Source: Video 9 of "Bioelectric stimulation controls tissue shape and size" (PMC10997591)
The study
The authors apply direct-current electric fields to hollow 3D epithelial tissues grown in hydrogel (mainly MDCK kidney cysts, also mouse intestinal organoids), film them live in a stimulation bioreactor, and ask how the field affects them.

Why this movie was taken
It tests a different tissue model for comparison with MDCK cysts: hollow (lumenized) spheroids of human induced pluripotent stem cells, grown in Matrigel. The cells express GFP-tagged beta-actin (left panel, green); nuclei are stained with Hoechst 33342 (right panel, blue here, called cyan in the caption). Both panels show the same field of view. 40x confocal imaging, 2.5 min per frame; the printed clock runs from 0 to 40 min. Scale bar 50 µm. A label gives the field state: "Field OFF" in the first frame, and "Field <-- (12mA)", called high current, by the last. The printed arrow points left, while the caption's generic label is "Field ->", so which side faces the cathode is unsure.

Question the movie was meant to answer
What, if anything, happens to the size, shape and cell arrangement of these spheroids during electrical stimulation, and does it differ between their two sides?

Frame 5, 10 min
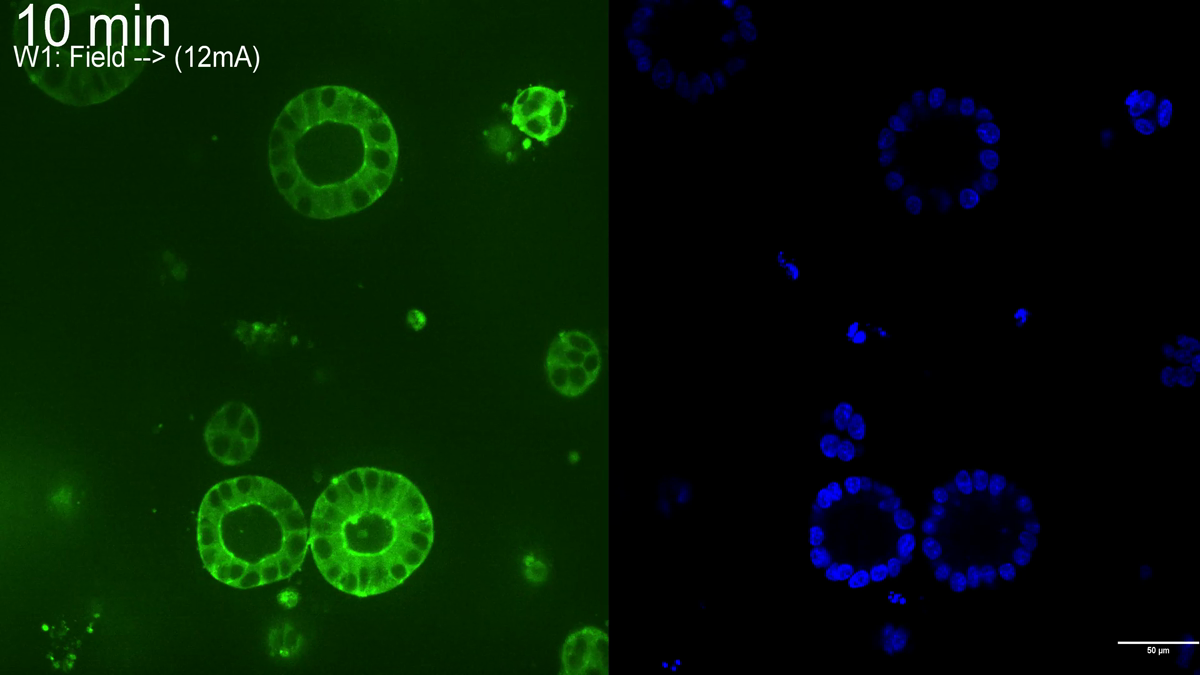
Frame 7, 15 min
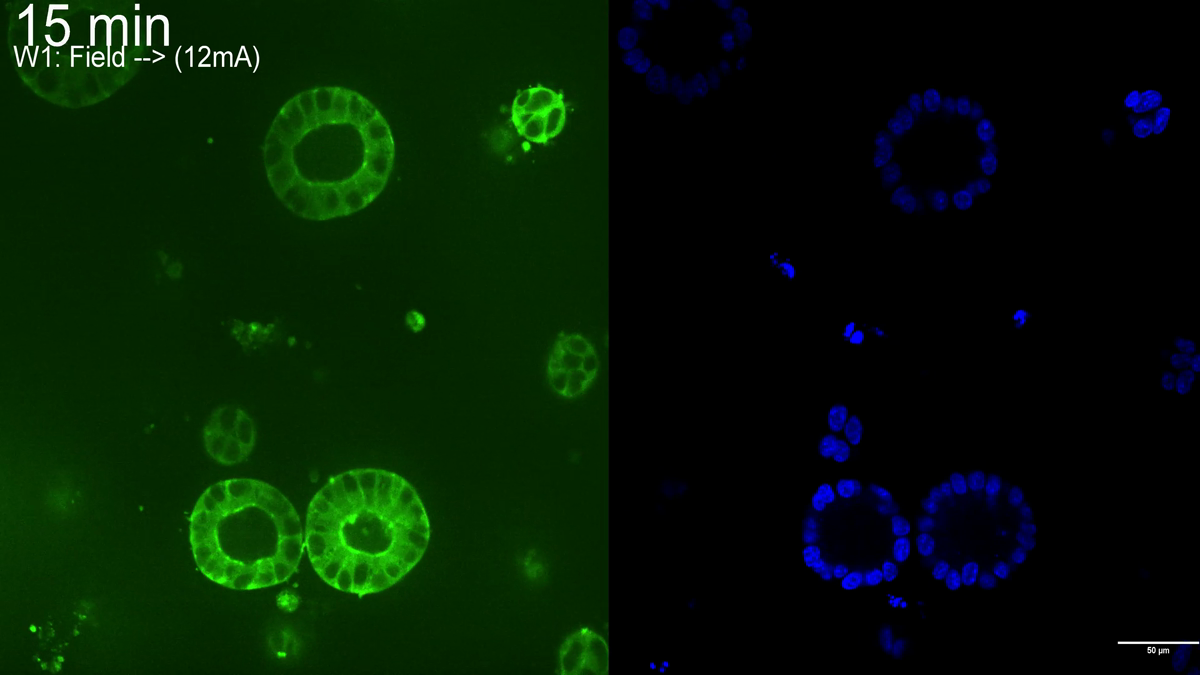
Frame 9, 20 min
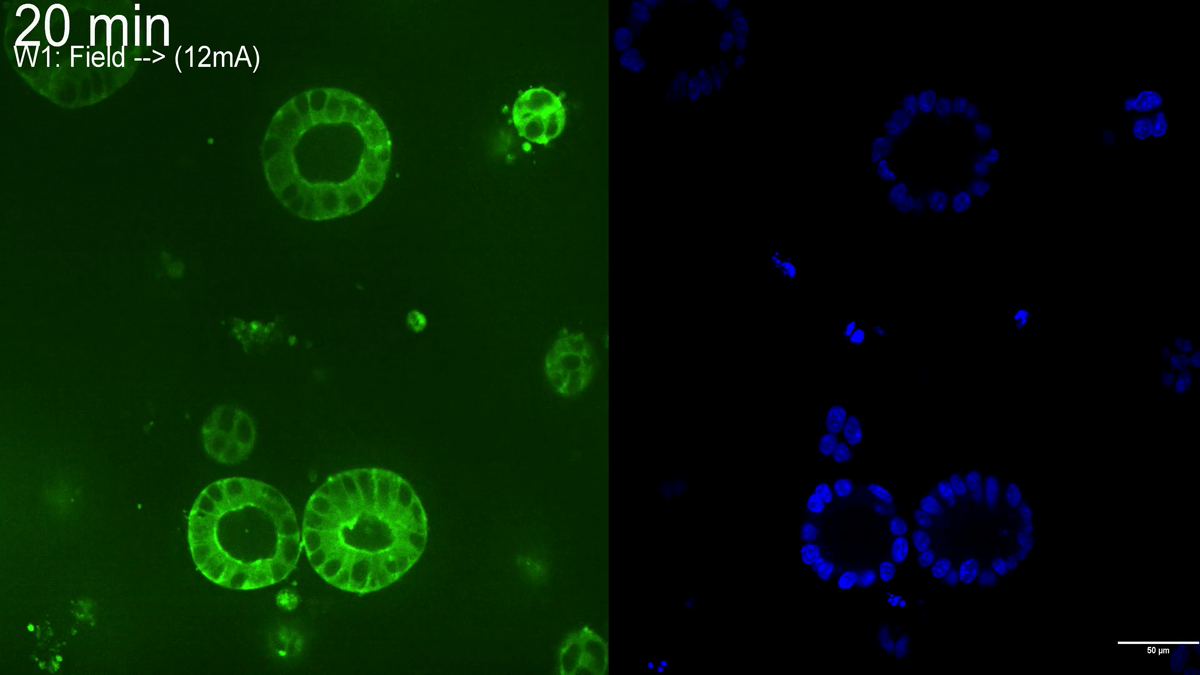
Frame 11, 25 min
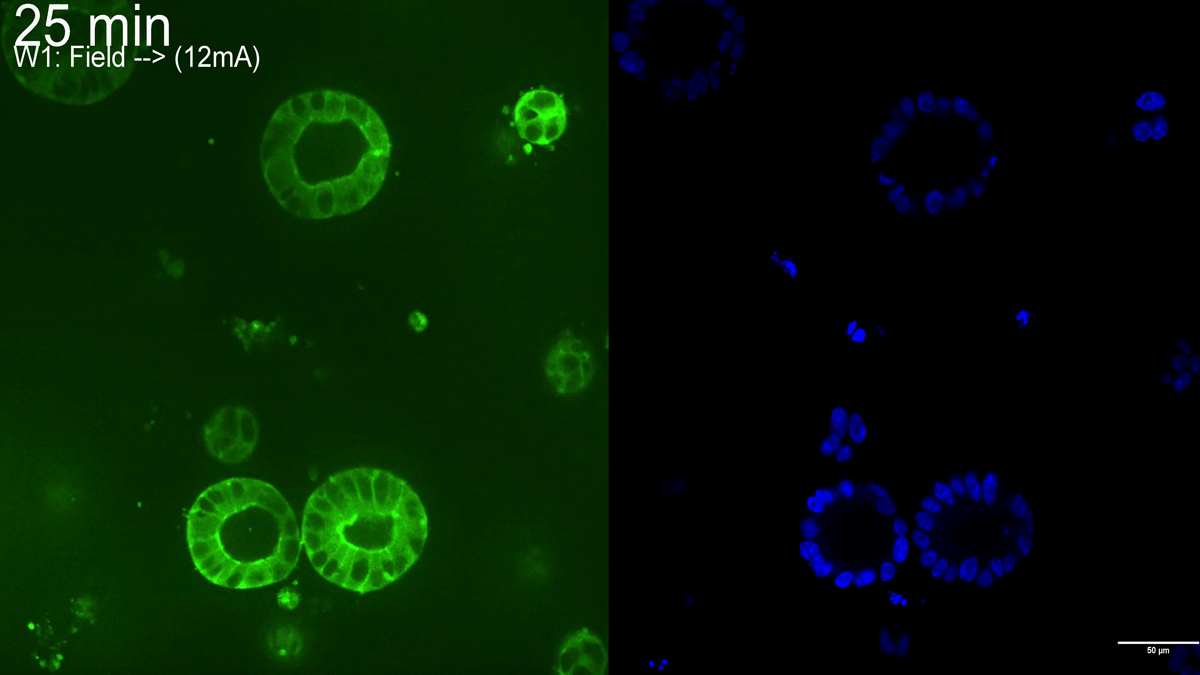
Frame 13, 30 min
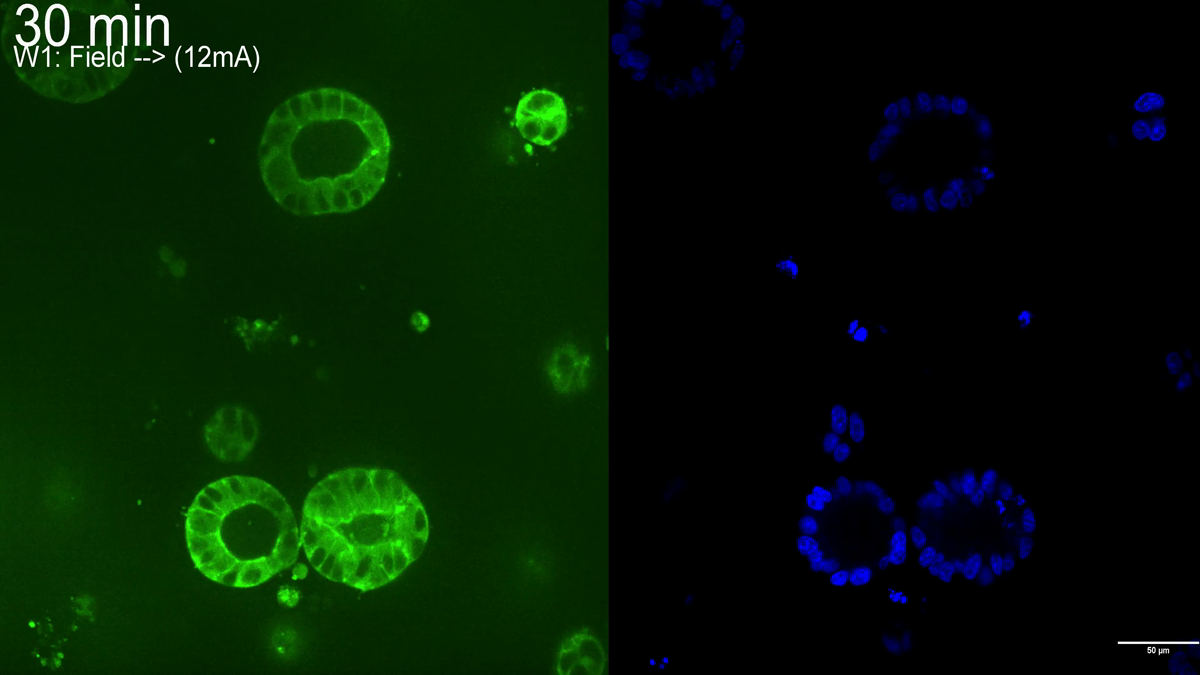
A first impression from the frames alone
The epithelium transfers thickness from one side to the other while lumen and outer size hold, on the side opposite to the study's MDCK cysts. Seen: after the field comes on, the tail-side wall of the left member grows from about 15-16 to 22-23 µm, the opposite wall thins from about 15-16 to 11-12 µm, and the lumen moves about 7 µm off-centre at near-constant size. The upper spheroid reverses its initial asymmetry. Outer diameters stay within about 5%. Known: one-sided swelling alone would enlarge the tissue or shrink the lumen. Inference: one side loses height or volume as the other gains it, by coupled swelling and shrinkage, fluid shunting or cell repacking. My notes put the MDCK thickening at the arrowhead, so the side may depend on cell type, unless the arrows differ in meaning.

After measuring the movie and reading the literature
Stem-cell spheroids thicken toward the anode, as reported
In an electric current, three hollow balls of human stem cells all became thicker on the side facing the positive electrode and thinner on the other, the opposite side to kidney cysts, and the source paper already says so.

The mechanism cannot be settled here: there is no z-stack, no no-current hiPSC confocal movie and no inhibitor in hiPSC, and my nuclear test is inconclusive. The observation itself is mostly real, and the paper reports it.

I traced outer and luminal boundaries in the three measurable hollow spheroids. All three thicken at the arrow's tail and thin at its head. In the left member of the touching pair the tail-side wall goes from 14.6 to 22.5 µm and the opposite wall from 17.1 to 11.0 µm by frame 16; the lumen moves about 7 µm while its area, the outer area and the wall area end within about 3% of their start. The isolated upper spheroid reverses its asymmetry (17.8 to 22.1 against 23.2 to 14.5 µm). The right member does the same up to frame 11 (23.4 to 27.9 against 27.0 to 21.8 µm).

Size holds throughout in only one of the three. The upper spheroid loses about 11% of its section area late on. The right member's lumen narrows by frame 12, then its open lumen is lost amid nuclear debris, so injury may coexist. A focus and stage jump occurs between frames 4 and 5, but the walls keep changing gradually after it.

The tail is the anode side. Three of three MDCK movies without PI3K inhibitor thicken at the arrowhead instead; one follows the field when it is reversed, and the one PI3K-inhibited movie behaves like hiPSC.

None of this is new. The source text, citing this movie, says hiPSC spheroids thin on the cathode-facing side, opposite to MDCK, and do not inflate. Supplementary Figure 18 shows both. The authors favour electrotaxis around a curved shell, with nuclear tracks from MDCK (Fig 5c). A separate paper states that iPSCs migrate strongly toward the anode, which fits the side.

I put cell repacking by anodal electrotaxis at about 65%. Against it, nuclear counts by side show no clear shift in two hiPSC spheroids, and the nuclear signal moves toward the anode in one but returns to its start in the other. As a control, the same measures clearly detect crowding in one MDCK movie, but the counts miss it in another. Paired in-place swelling and shrinkage, the first reader's other option, therefore stays open at about 20%. This check adds numbers, not a finding.

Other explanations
1. Paired in-place height or volume change, or fluid shunting (first reader): about 20%. For: no clear shift in nuclear counts, and 1 of 2 nuclear centroids returns to its start; one plane cannot separate it. Against: same geometry in MDCK follows tracked electrotaxis (Fig 5c) and flips with PI3K inhibition.
2. Focus change, tilt or rotation as main cause: about 8%. For: real focus/stage jump at frames 4-5; no z-stack. Against: gradual trend afterwards, same side in 3 of 3, and Supp Fig 18 shows it in transmitted light.
3. Contact mechanics of the pair: about 3%. Against: the isolated upper spheroid does it too.
4. Injury at 12 mA as cause of the asymmetry: about 4%. For: the right member loses its open lumen and shows debris from frame 13, the upper one shrinks late. Against: asymmetry precedes these changes.
5. Reversed electrode meaning: very unlikely; the paper calls the thinned side cathode-facing.

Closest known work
PMC10997591 (source, opened): same movie, cells, side, lack of inflation and opposite polarity to MDCK. Left as new: only hiPSC wall and lumen-offset numbers.
PMC8616144 (opened, passages): states iPSCs show strong anodal electrotaxis, citing earlier work; same direction, but cell migration, not wall thickness of hollow spheroids.
PMC5447312 (opened, passages): lists human embryonic and iPS cells as galvanotactic, citing Zhang 2011 on hiPSC guidance, which I did not open (searches did not return it).
PMC4466259 (opened, passages): neural precursor migration; no lumen.
Other search hits not opened.

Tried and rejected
Polar threshold segmentation cut into dark nuclei and leaked into the neighbour; watershed merged debris with the left spheroid; replaced by closed-contour gradient tracking. Nuclear counts by side: no clear trend, and the positive control worked in 1 of 2 MDCK movies, so neither evidence for nor against migration. Nuclear centroid: for in the left spheroid, not in the upper. Focal jump tested as the main cause and rejected because the trend continues after it. Novelty rejected after the text and Supp Fig 18.

